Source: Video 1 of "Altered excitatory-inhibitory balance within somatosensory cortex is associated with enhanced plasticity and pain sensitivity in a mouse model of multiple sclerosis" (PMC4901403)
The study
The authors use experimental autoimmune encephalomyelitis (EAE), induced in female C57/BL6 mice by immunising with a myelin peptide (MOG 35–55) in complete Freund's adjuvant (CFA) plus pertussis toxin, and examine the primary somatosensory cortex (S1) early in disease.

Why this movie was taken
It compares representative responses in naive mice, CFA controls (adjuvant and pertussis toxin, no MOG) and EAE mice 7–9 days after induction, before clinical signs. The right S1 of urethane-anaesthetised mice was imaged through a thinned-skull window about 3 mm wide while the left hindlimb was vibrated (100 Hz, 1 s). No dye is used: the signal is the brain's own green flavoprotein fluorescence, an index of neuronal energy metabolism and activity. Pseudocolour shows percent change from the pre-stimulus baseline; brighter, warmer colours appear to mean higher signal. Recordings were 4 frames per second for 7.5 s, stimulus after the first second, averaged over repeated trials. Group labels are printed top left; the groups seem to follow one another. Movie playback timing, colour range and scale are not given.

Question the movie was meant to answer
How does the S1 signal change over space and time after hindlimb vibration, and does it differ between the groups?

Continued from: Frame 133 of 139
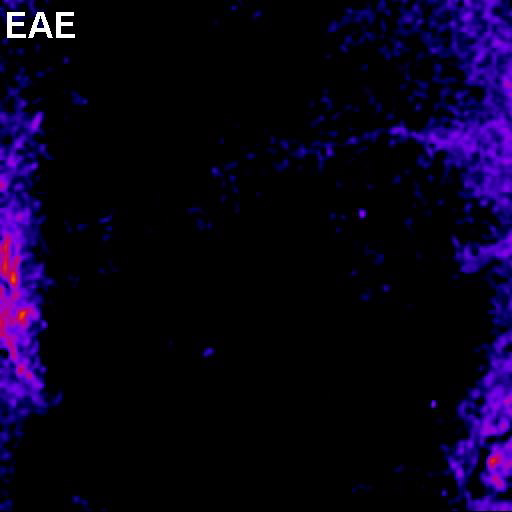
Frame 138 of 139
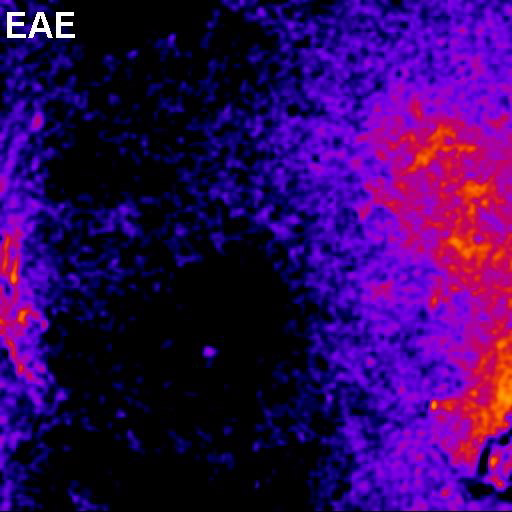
The EAE cortex stays in its trough for another frame, then recovers unevenly, and the best-preserved side again leads. Flavoprotein signal rises first near the margins, spreads across much of the window, then slips back slightly in the middle and at the opposite margin, while the leading side largely keeps its gain. That side probably sheds extra blood volume, or regains its redox balance, sooner. A broad slope with no compact focus argues against renewed hindlimb drive.

This run includes a step the first one skipped, showing that the recovery spreads inward from the margins in stages and is not one jump. A rounded patch in the middle barely recovers, so blood volume or flavoprotein reduction may persist there. The fixed specks brighten and dim with the advance and retreat, so a shared fluctuation rides on the regional recovery. The branching vessel line disappears as surrounding tissue brightens past it, which supports the idea that light over vessels carries less of the tissue change.

Across the movie, EAE cortex shows the strongest, widest and longest hindlimb response, apparently on a common display scale, but one animal per group cannot establish its cause or a group difference.

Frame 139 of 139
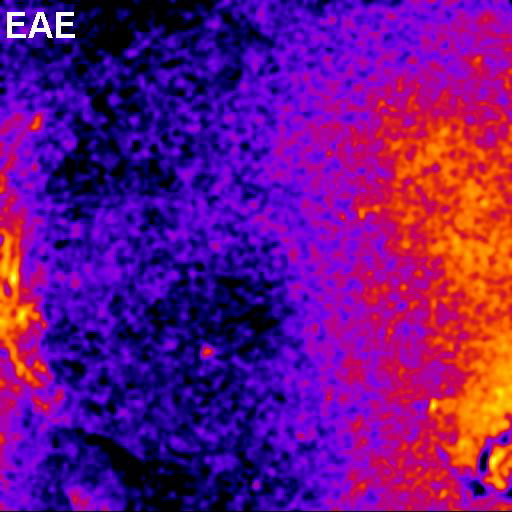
The EAE cortex resumes its climb out of the dip, and the rise spans the whole window. Flavoprotein signal lifts off the bottom of the range through the middle and hindlimb territory, while the already leading side gains too and keeps the slope. The rounded patch I described at frame 138 as barely recovering now partly refills, so much of its deficit was reversible. Its darkest part and the vessel-like strip still lag, probably because extra blood volume clears last there, or flavoproteins stay more reduced.

A rise shared by the whole window right after a slight retreat, with the fixed specks brightening in place, again points to a breathing, vascular or lamp fluctuation on top of slower recovery. It took about half a second, since a recorded map is skipped. No compact focus appears, so renewed hindlimb drive is unlikely. This is the same map as frame 116 of the first showing. In that showing one more map followed, with signal still rising everywhere and the regional pattern still present, so the recording ends, about seven seconds after the response began, without showing how long full metabolic and vascular recovery takes.

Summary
Flavoprotein fluorescence reports the energy cost of hindlimb input. Thalamic drive loads right S1 neurons with sodium and calcium, pumping consumes ATP, and faster respiration oxidises mitochondrial flavoproteins. All three cortices went from flat rest to a hindlimb focus, then spread, fading and a dip below rest. Each recording is shown twice: most second-run maps are identical to first-run maps. Each run omits about a quarter of the maps, so the two together restore the full sequence at four per second, from which the times below come.

The naive cortex peaked about half a second after its focus appeared (frames 4–6, replayed 28–29), its surround fading before the focus, with a trough near five seconds (frames 18–20, 41–43). The CFA cortex responded at frames 50–58 (replayed 73–81), with a weaker distant patch, a window-wide rebound (60–61, 83–84) and a fluctuating dip (63–70, 86–93). The EAE cortex started as one focus (frame 120), saturated within half a second (98, 121), spread to distant patches and margins (102, 125) and faded over about two seconds, while an outlying arc brightened again (106–108, 129–131). Its dip and uneven recovery (109–117, 133–139) probably mix blood volume, flavoprotein reduction and window-wide fluctuation.

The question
The movie answers the first half fairly clearly: vibration evokes a focal rise in S1 that spreads, contracts and gives way to a longer dip. Absorption by extra blood probably makes much of that dip; in awake mouse whisker cortex, correcting for blood removed a similar one (PMC5759369).

For these three animals it also shows a graded difference. Resting maps share the same level and noise in all groups, which suggests one display scale. On it, the peak rise of the CFA focus is roughly 1.5 times the naive one, and the EAE focus saturates at no less than about 1.7 times the CFA one. Above one moderately high level, the response covers at most about a tenth of the naive window, a quarter of the CFA window and nine-tenths of the EAE window. Above a lower level, the focus lasts about 1.5, 2 and nearly 4 s. The adjuvant alone may therefore enlarge the response a little, and EAE adds much more. This suggests early cortical hyperresponsiveness. One animal per group, and replays that add no independent trial, cannot establish variability or cause, and metabolism or blood volume could contribute.

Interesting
First, a distant patch lit up with the hindlimb focus in CFA (frames 50 and 73) and more strongly in EAE (frames 97 and 121). It could be a connected motor or sensory field, recruited more readily in EAE; in urethane-anaesthetised rats, hindpaw input spreads well beyond its own map (PMC3400596). I am fairly sure of the patch, less of its identity. Mapping motor and other limb areas, with faster calcium imaging and focal silencing of S1, would test it.

Second, in EAE cortex away from the focus brightened again while the focus was still fading (frames 106–107, 129–130), and CFA showed a weaker version (60–61). It could be prolonged network activity in weakly inhibited cortex, or vascular or lamp fluctuation on top of regional recovery. I am sure of the sequence, not the cause. Simultaneous haemoglobin imaging, interneuron recordings and low-dose GABA-A blockade in all groups would separate these. The low EAE margins at onset (frame 120) are weaker evidence for surround inhibition, because the CFA margins also fell at onset.

Third, the late dip did not simply mirror activation, and one side of the EAE cortex recovered above rest (frames 112–117 and 136–139). This could mean uneven neurovascular coupling. I am fairly sure of the pattern, not the cause. Haemoglobin imaging, with breathing and lamp monitoring, would test it.

